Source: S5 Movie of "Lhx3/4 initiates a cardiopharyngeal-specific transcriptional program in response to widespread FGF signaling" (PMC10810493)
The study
The authors work with embryos of the tunicate Ciona robusta and ask how different cell lineages respond differently to the same FGF signal. They test the homeobox transcription factor Lhx3/4 by CRISPR knockdown in the heart/pharyngeal muscle lineage and by misexpression in the anterior neural plate (ANP).

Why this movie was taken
It is the second control for the misexpression experiments. The embryo was electroporated with Dmrt>GFP, without Dmrt>Lhx3/4. GFP (shown in grey) labels cells of the ANP lineage; there is no other marker. Single panel, live confocal imaging (20x objective), assembled from Z-stacks. The legend gives 20-minute intervals, from Stages 15-16 (about 7 h after fertilization) through Stage 25; no clock or scale bar is visible in the first and last frames, and whether all 13 frames keep this spacing is unsure. The legend says dorsal up, anterior left, but the frames shown do not clearly fit this (the strongest GFP is on the right), so orientation is unsure. Part of a second, very dim object is in the first frame.

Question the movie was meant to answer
How do the shape, arrangement and position of the GFP-labelled ANP cells change over time in a control embryo?

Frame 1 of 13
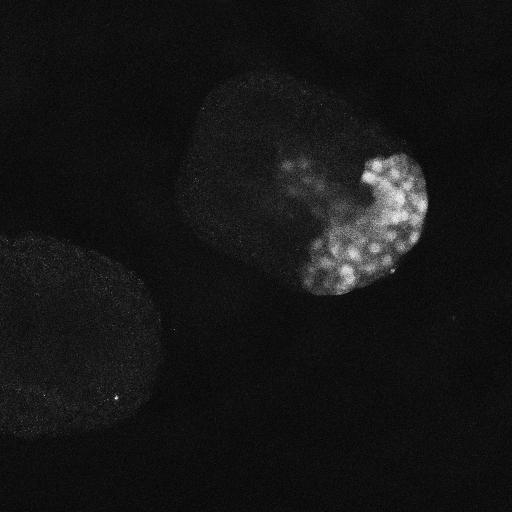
The system is a *Ciona* neurula whose anterior neural plate (ANP) is about to be reshaped into the front of the head. The Dmrt enhancer marks this lineage: in other ascidian work, FGF signalling helps switch Dmrt on in the anterior neural precursors. Their descendants form the adhesive palps at the front tip, the anterior sensory vesicle (brain) and the oral siphon primordium. FGF/ERK signalling later helps divide these fates, and neural tube closure normally zips forward from the posterior. The study asks whether Lhx3/4 changes how the lineage reads FGF. This embryo carries only the reporter, so it should show normal ANP morphogenesis.

At this stage the ANP cells form one cohesive, curved sheet capping one end of the embryo, presumably the anterior. They are small and closely packed, with rounded bright spots that are probably nuclei, where free GFP tends to accumulate. The concave notch in the sheet may be the plate bending or simply its edge seen obliquely; one frame cannot tell. A few much dimmer cells nearer the middle of the embryo may be weak off-lineage expression or labelled cells lying deeper. The rest of the embryo is nearly dark, as expected for a lineage-restricted driver, and the neighbouring embryo shows no clear labelled domain.

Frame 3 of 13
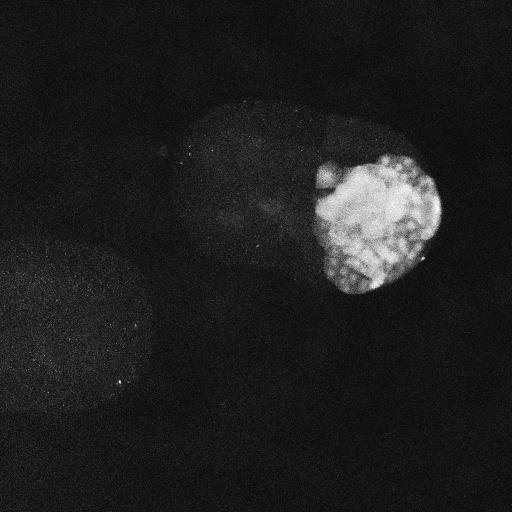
The anterior neural plate is changing from a curved sheet into a compact, multilayered mass, probably as its neural part folds inward and the neural folds close over it. The notch fills first, and the labelled cells then form a dense core reaching farther back into the embryo, while smaller, separately resolved cells remain around it. The core is probably the forming anterior sensory vesicle, and the outer cells probably future palp and other anterior ectoderm, though GFP alone cannot assign these fates. The notch's loss favours real bending over a plain edge view, but embryo rotation could contribute.

The core's brightness fits continued GFP accumulation plus cells stacked in the projection, which also hides their boundaries. A small labelled group now protrudes at the rear margin, still next to the main mass. The faint mid-embryo cells lose about a third of their contrast against the surrounding body but do not disappear: they remain as a dim streak running back from the head, partly overshadowed by the bright core and perhaps turned away from view. The body behind the head has narrowed, consistent with early tailbud elongation.

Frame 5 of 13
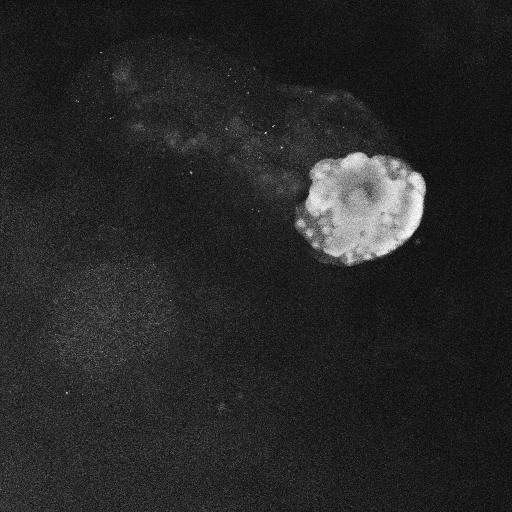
The labelled ANP descendants now form a rounded, cohesive head territory while the unlabelled body behind them extends into a clear tail. The small group that stuck out at the rear margin has joined the main outline, now bordered by rounded lobes, so it was probably drawn in rather than migrating away, although rotation could also hide the gap.

The dense core first becomes almost uniformly bright, then its centre dims by about a fifth. The dimming is gradual, follows no cell outline and sits in tissue that was brilliant just before. It need not mean that cells parted: a cavity opening in the sensory vesicle is possible, but so is a detector response that fails where GFP is strongest, or signal loss through thick tissue. The outer front cells form a broader, brighter band, probably surface epithelium seen edge-on and including future palp cells, while separate small cells persist at the rear.

In ascidians, tail extension is driven largely by notochord intercalation, which is unlabelled here. Faint patches now line mainly one side of the tail, running back from the head much as the earlier mid-embryo streak did. They are probably the same weakly labelled cells carried along as the tail lengthens, though they could also be newly detectable off-lineage cells.

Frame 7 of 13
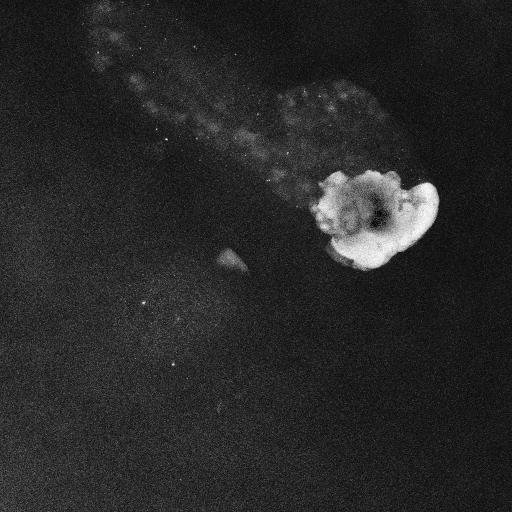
The labelled ANP descendants are separating into two outlines: a lobed inner mass next to the trunk and a thick outer crescent over the front of the head. The crescent has become smoother and more uniformly bright, and one end now projects beyond the inner mass, with clefts between them at both ends. This probably reflects surface cells packing into a taller epithelium, including palp precursors, while the inner mass is probably forming brain. A shallow dent in the crescent's outer edge may be early subdivision, but palps cannot yet be identified.

The dim centre has deepened steadily until it is about as dark as the empty water, which makes the inner mass look like a hollow cup. It is probably not empty. The patch fades in gradually, and it flickers about three times as strongly as background of the same brightness, as bright tissue overloading the detector would. So the clefts at the edge are better evidence of tissue separation than the dark middle, and a brain cavity cannot be read from it.

The tail now extends out of view, and weak spots are appearing in the trunk bulge. A small spot that appeared beside the neighbour midway through the interval has become a wedge; it is separate from the head, so nothing shows it to be a migrating ANP cell.

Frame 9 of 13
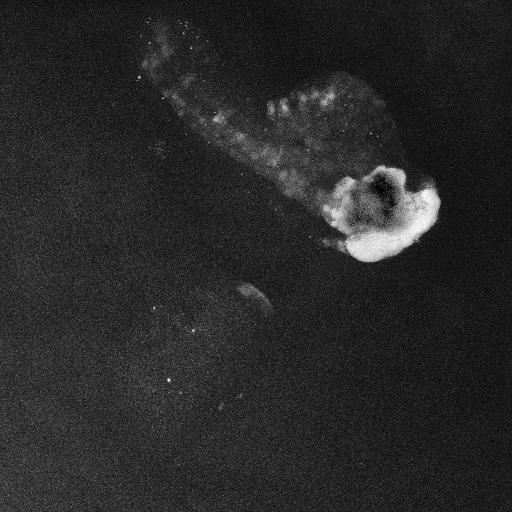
The labelled head tissue keeps its two-part layout but is refined rather than rearranged. The outer crescent rounds into a smoother, more continuous band, probably as anterior surface cells tighten into one epithelium. Its shallow dent has gone, so my suggestion of early palp subdivision is not supported. At the crescent's rear end, a dim flap has become a short, thin trail of weakly labelled cells, still attached; they may be lagging behind the compacting sheet or being shed.

The inner mass, the probable brain, has become more deeply notched between two lobes. Its dark centre has enlarged and shifted toward the trunk side, but this is not a widening cavity: at its darkest it is less than half as bright as the empty water around the embryo, which an open space cannot be. Detector overload in the most strongly labelled tissue, or processing of it, is the likely cause, so the patch probably marks where GFP is densest and says nothing about a lumen.

The weak spots in the trunk bulge brighten into a row along its rear margin near the tail, probably weak GFP outside the ANP; autofluorescence is less likely because single spots rise by roughly half. The tail's far end is back in view, presumably through bending or movement.

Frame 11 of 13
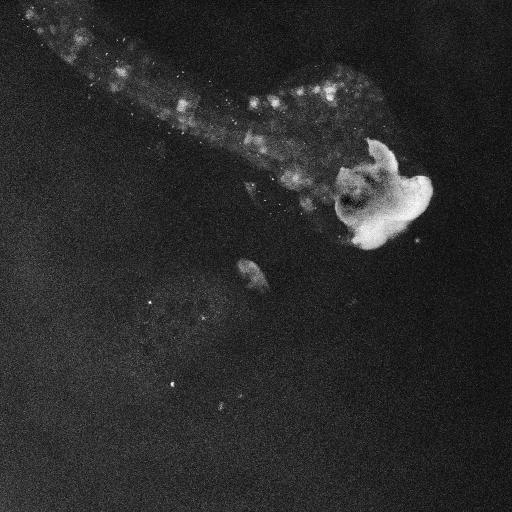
The labelled head tissue keeps its cohesion but changes outline, mostly late in the interval. The inner mass's front lobe first thickens, then extends toward the trunk as a tapered prong, while the rear cleft nearly closes and the rim runs smoothly into the crescent. The first control movie shows a similar prong leaving the inner labelled mass after about the same number of frames, so this is probably a normal bending and stretching of the epithelium. However, the tail straightens at the same time and shows a different pattern of spots, so a twitch or roll probably contributes. The inner mass and crescent now look less separate than I described, and neither can be assigned a final fate.

The dark patch first becomes a band across the inner mass, at its deepest only about a third as bright as the empty water, then reappears smaller on the side nearest the tail. That depth again points to overload in the brightest tissue, so the patch's wandering need not report any movement of cells. The crescent's thin cell trail shrinks to a stub, drawn in, shed or hidden. The row of spots along the trunk margin keeps its order, brightens and spreads out by about a quarter, so these are weakly labelled cells rather than noise, and that part of the trunk may be lengthening or turning toward the viewer.

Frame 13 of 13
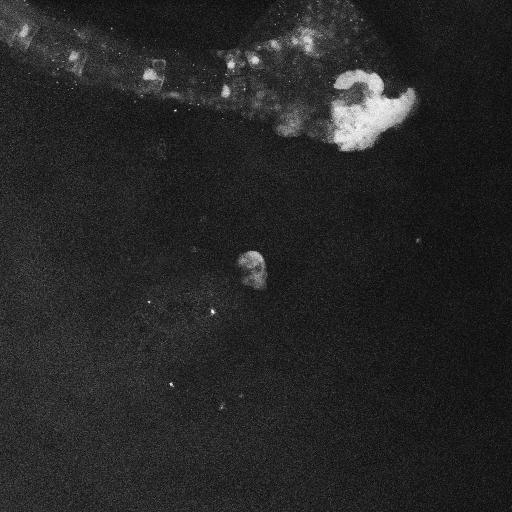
The labelled ANP tissue folds further while remaining one cohesive head territory. Its prong bends progressively: the tip first turns toward the tail, then the whole strip arches into a hook around a dim space. At first the trunk's row of spots barely changes, so real tissue bending looks more likely than a roll alone, although the embryo later shifts as a whole. The first control embryo also curls its inner strip around a rounded dim space at this age, which makes the hook a probable feature of normal head morphogenesis. It may be the wall of the sensory vesicle wrapping its lumen, but GFP cannot show whether it is brain, oral siphon primordium or palp ectoderm.

The hook's space is different from the old dark patch, which fills with signal before the hook closes. The new space keeps a weak signal above the background and is bounded by sharp tissue edges, so it is probably a real gap or unlabelled tissue. The projected outline of the whole territory shrinks by about a quarter to a third, through compaction or turning. The crescent's rear stub merges into a blunt edge, and its front end tapers to a point; distinct palps are not visible.

Along the tail, several spots resolve into box-shaped cells with bright, probably nuclear, centres. These are weakly labelled off-lineage cells, perhaps muscle or epidermis, rather than migrating ANP cells.

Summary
The Dmrt enhancer marks the anterior neural plate (ANP), which in *Ciona* gives rise to anterior brain, palps and oral siphon primordium. At about 7 h after fertilization, labelled cells form a curved, notched sheet over one end of the neurula (frame 1). By frame 5 (about 80 min later, if the 20-minute spacing holds) they form a rounded mass, probably through folding and neural tube closure, while the largely unlabelled body extends a tail. By frame 7 (about 120 min) a smooth outer crescent, probably surface ectoderm, is set off by clefts from an inner lobed mass, possibly brain. By frame 11 (about 200 min) a prong extends from the inner mass, and by frame 13 (about 240 min) it arches into a hook. The dark centre of frames 7-11 is not evidence of a brain cavity: in frames 9 and 10 it is darker than the empty water, so it is probably detector overload or processing where GFP is densest. Thirteen frames at 20 minutes end near 11 h, whereas *Ciona* hatches at about 17.5 h at 18 °C (PMC7578030), and Stage 25 comes at about 13 h in the related *Ascidiella* (PMC8718802), so the spacing, temperature or final stage is uncertain.

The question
The movie answers this partly. Tissue-level change is clear: a sheet (frame 1) becomes a compact mass (frame 5), then a crescent and an inner lobed mass (frame 7), then a pronged and finally hooked shape (frames 11 and 13). The labelled ANP cells stay together at the presumed head end throughout, and no cell visibly migrates into the trunk or tail. The late shift of the head accompanies the whole embryo, so it is not migration. Individual cell rearrangements cannot be followed, because boundaries disappear as signal builds up and cells overlap. Rotation may contribute to shape changes, especially around frame 11. Fates and distinct palps cannot be identified. The first control embryo (S4) also goes from sheet to compact mass to inner hook, which supports a normal sequence, but two embryos cannot show the range of variation.

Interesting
1. *A labelled strip curls into a hook* (frames 11 and 13). A similar strip curls around a rounded dim space late in the S4 control, so this is probably normal morphogenesis, perhaps the sensory vesicle wall bending around its lumen. I am fairly sure of the shape change, but unsure of its cause or tissue identity. A membrane marker, individual Z-slices and fate reporters would test this.

2. *Weakly labelled cells appear outside the head.* A faint streak runs back from the ANP in frame 1, patches line one side of the tail by frame 5, and box-shaped tail cells and a row of trunk spots are clearest in frames 11 and 13. The S4 control also has its brightest trunk spots near the junction with the tail, where many evenly spaced trunk spots look like epidermal nuclei. These cells could reflect leaky Dmrt enhancer activity in epidermis, muscle or another tissue; autofluorescence fits the cell-like outlines less well. I am confident that the tail signals are cells, but not of their type. Unelectroporated controls, tissue markers and *Dmrt* in situ hybridization would help.

3. *A separate signal appears beside the dim neighbour*, absent in frame 5, a small spot in frame 6, wedge-shaped in frame 7, and rounded and about twice as large by frame 13. It may be a small mosaic patch of ANP cells in that embryo, or a detached cell clump. My confidence is low. Brightfield imaging and a co-electroporated ubiquitous reporter would distinguish these.

